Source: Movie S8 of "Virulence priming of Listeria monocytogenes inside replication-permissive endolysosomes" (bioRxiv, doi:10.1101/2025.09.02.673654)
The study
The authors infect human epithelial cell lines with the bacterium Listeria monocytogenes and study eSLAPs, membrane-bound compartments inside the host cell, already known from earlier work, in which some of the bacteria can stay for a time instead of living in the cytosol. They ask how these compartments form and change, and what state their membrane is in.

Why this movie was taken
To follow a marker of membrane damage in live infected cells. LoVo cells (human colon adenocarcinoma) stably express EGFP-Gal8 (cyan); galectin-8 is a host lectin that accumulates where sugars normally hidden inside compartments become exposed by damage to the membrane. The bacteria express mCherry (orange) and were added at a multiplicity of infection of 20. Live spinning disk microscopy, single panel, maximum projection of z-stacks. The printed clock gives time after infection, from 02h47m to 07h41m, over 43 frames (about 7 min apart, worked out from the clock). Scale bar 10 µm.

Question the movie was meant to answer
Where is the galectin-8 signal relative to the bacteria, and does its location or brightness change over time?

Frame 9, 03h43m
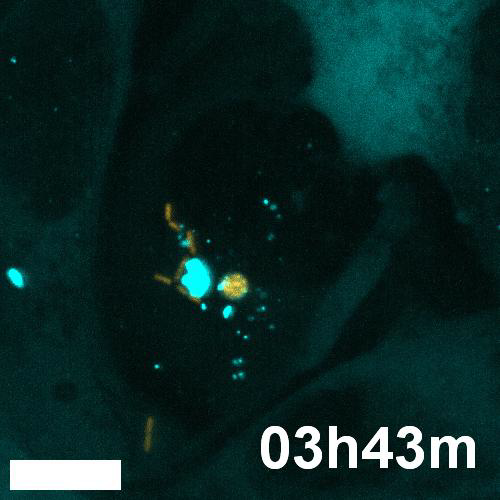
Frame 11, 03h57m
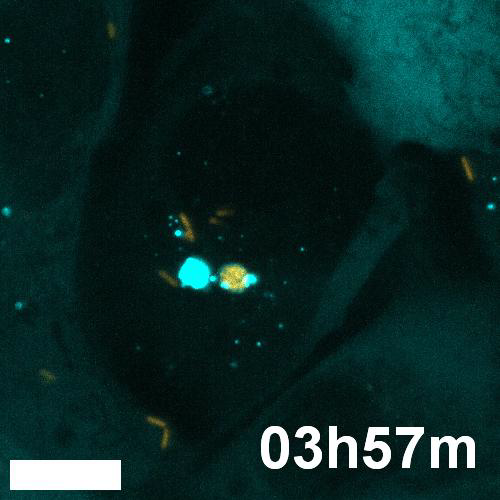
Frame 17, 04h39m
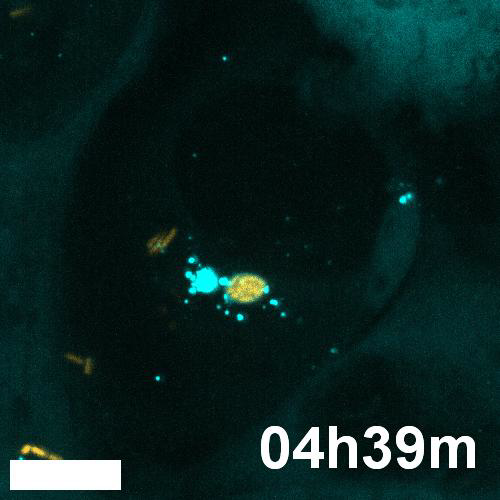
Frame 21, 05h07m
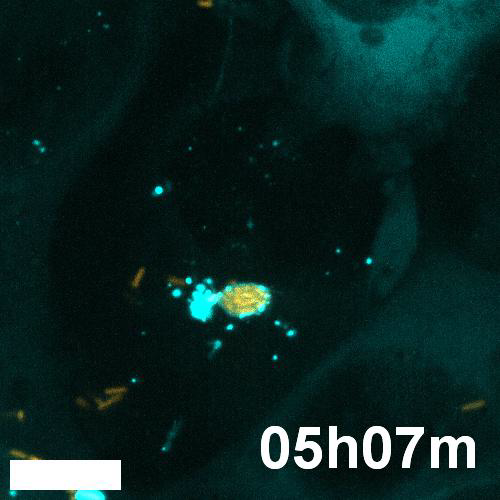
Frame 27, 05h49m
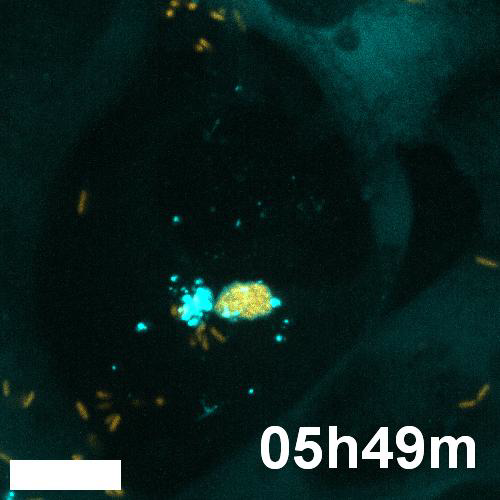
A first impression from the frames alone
A compartment holds growing bacteria for hours while its damage mark slowly increases. Seen: a weak Gal8 veil lies over the whole bacterial mass from about 03h43m and roughly triples by 06h38m. Patches come and go, and a nearly continuous rim appears from 06h24m, while the bacteria stay packed. Known: galectin-8 marks glycans exposed by membrane damage, and Listeria vacuoles usually coat abruptly when they tear, as the neighbour does at 03h01m. Inference: this membrane sits in a lasting intermediate state, leaky, patched or repeatedly repaired, and is neither sealed nor ruptured. Damage and bacterial release would then be separable steps.

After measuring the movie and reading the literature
Growing bacterial compartment slowly gathers damage marker before bursting
In the one long-lived compartment this movie shows, a rim of the damage-sensing protein galectin-8 slowly strengthens for about three hours while Listeria multiply inside it, until it bursts; the source paper already shows this compartment, plots ten like it and explains them as lastingly permeated.

What could not be tested comes first. The files hold no optical sections, no cells without EGFP and no repair marker, so neither the cause of the signal nor any resealing is shown. The one leakage test available went against a generally protein-leaky membrane: in Movie S14 a cytosol-access probe stays flat over 2 of 2 such compartments for more than two hours and jumps only at rupture, though the authors mention faint labelling before rupture in some.

What is seen, in 1 of 1 long-lived compartment: beside the nucleus, a packed group of Listeria grows from about 2.3 to 4.9 µm across and bursts by 06h52m. Its galectin-8 rim, above cytosol, goes from 93 to 183; the lower quartile, less affected by bright dots, from 71 to 139. All four sides rise while cytosol and a reference cell dim. The neighbour coats abruptly at 03h01m. The course is not smooth: the centre is flat from frame 12 to 20, and the rim jumps as dots pass.

Two details of the first reading change. About 60% of the early veil is what equally bright bacteria show elsewhere (25-29 of 44 units), so 'triples' depends on correction; raw centre signal doubles. And the nearly continuous rim begins about 05h07m, not 06h24m.

Galectin-8 marks sugars exposed by damage (established). A limited, lasting lesion that worsens before a separate break is the best explanation, about 65%. Docking or fusion of galectin-positive vesicles is the main rival, about 25%, and a projection cannot exclude it.

The source paper already contains this. Fig 2C shows this compartment. Fig 2D plots ten; by my eye about 4 of the 6 longer lines climb before the jump and 2 do not. Fig 1C shows membrane gaps. The text calls the compartments chronically permeated, and the Discussion assigns permeation to listeriolysin and rupture to PlcB, which is the 'separable steps' idea. The slow slope and bacterial spill-over are not named in the passages read. Related two-stage or galectin-positive vacuoles are known for Salmonella (PMC7416114), Coxiella (PMC5401879) and M. marinum (PMC13712727).

A possible difference between galectin-3 and galectin-8 remains a weak lead: in S7 galectin-3 does not rise before rupture in 2 of 2 compartments, but its apparent fade nearly vanishes without spill-over subtraction and after scaling to cytosol, and the lines in Fig 2B are mixed. The observation is sound after correction, and not new.

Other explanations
1) Docking or fusion of Gal8-positive vesicles and neighbour debris (about 25%). For: puncta touch it continually, a bright clump abuts its left end, rim jumps at frames 10, 13, 21. Against: rise on all four sides and a thin smooth rim. The projection cannot exclude it. 
2) mCherry spill-over or out-of-focus light (about 5% for the rim; about 60% of the early centre veil). For: objects of equal red carry 25-29 blue units, and frames 1-5 of the compartment itself are fully matched by 0.17-0.24 of red. Against: blue peaks at the rim where red falls; from frame 9 to 35 red rose 191 to 219 while the rim's lower quartile rose 52 to 173. 
3) More edge-on membrane as the compartment enlarges (about 5% as sole cause, likely contributor). For: diameter doubles. Against, weakly because the marker differs: two S7 compartments enlarge 2.2-2.7-fold in area without Gal3 rising. 
4) Display scaling or drift: rejected; cytosol and reference cell dim while the rim brightens.

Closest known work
Nearest: source preprint 10.1101/2025.09.02.673654 (opened): same compartment, result and explanation. Left over: only the naming of the slope and the spill-over estimate. 
PMC7580998 (opened by keyword): defines eSLAPs, LLO on them, growth inside; no galectin on eSLAPs in the passages returned. 
PMC7416114 (opened by keyword): Salmonella vacuoles expose sphingomyelin gradually, then Gal8 appears abruptly; two stages too, but Gal8 marks only the catastrophic one, whereas here it is low and lasting beforehand. 
PMC5401879 (opened by keyword): Coxiella vacuoles carry Gal3/Gal8 with transient damage, autophagy proposed to help resealing; galectin-positive vacuole keeping its bacteria, other organism. 
PMC13712727 (opened by keyword): M. marinum, repairable then catastrophic damage by separate bacterial factors; same logic, other reporters. 
Not opened (search openings only): PMC10653851, PMC6329560, PMC8746789, PMC11731705.

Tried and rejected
Fixed-size tracking failed in frames 1-5, repeated with a smaller opening. First spill-over estimate (0.2 of red, from dim single bacteria) was rechecked on objects of equal brightness and lowered to about 0.13-0.16, so I withdrew the statement that the early veil is almost entirely spill-over. Gain drift and left-side debris as sole cause rejected. Rim onset at 06h24m rejected. Coat without release: the S7 left eSLAP is fully Gal3-coated and packed at 06h11m, dispersed at 06h18m (1 of 2 S7 compartments), so coating can precede dispersal, by about one 7-min frame. S14 leakage test: no gradual entry, 2 of 2. Gal3 dilution idea weakened by its own sensitivity test.

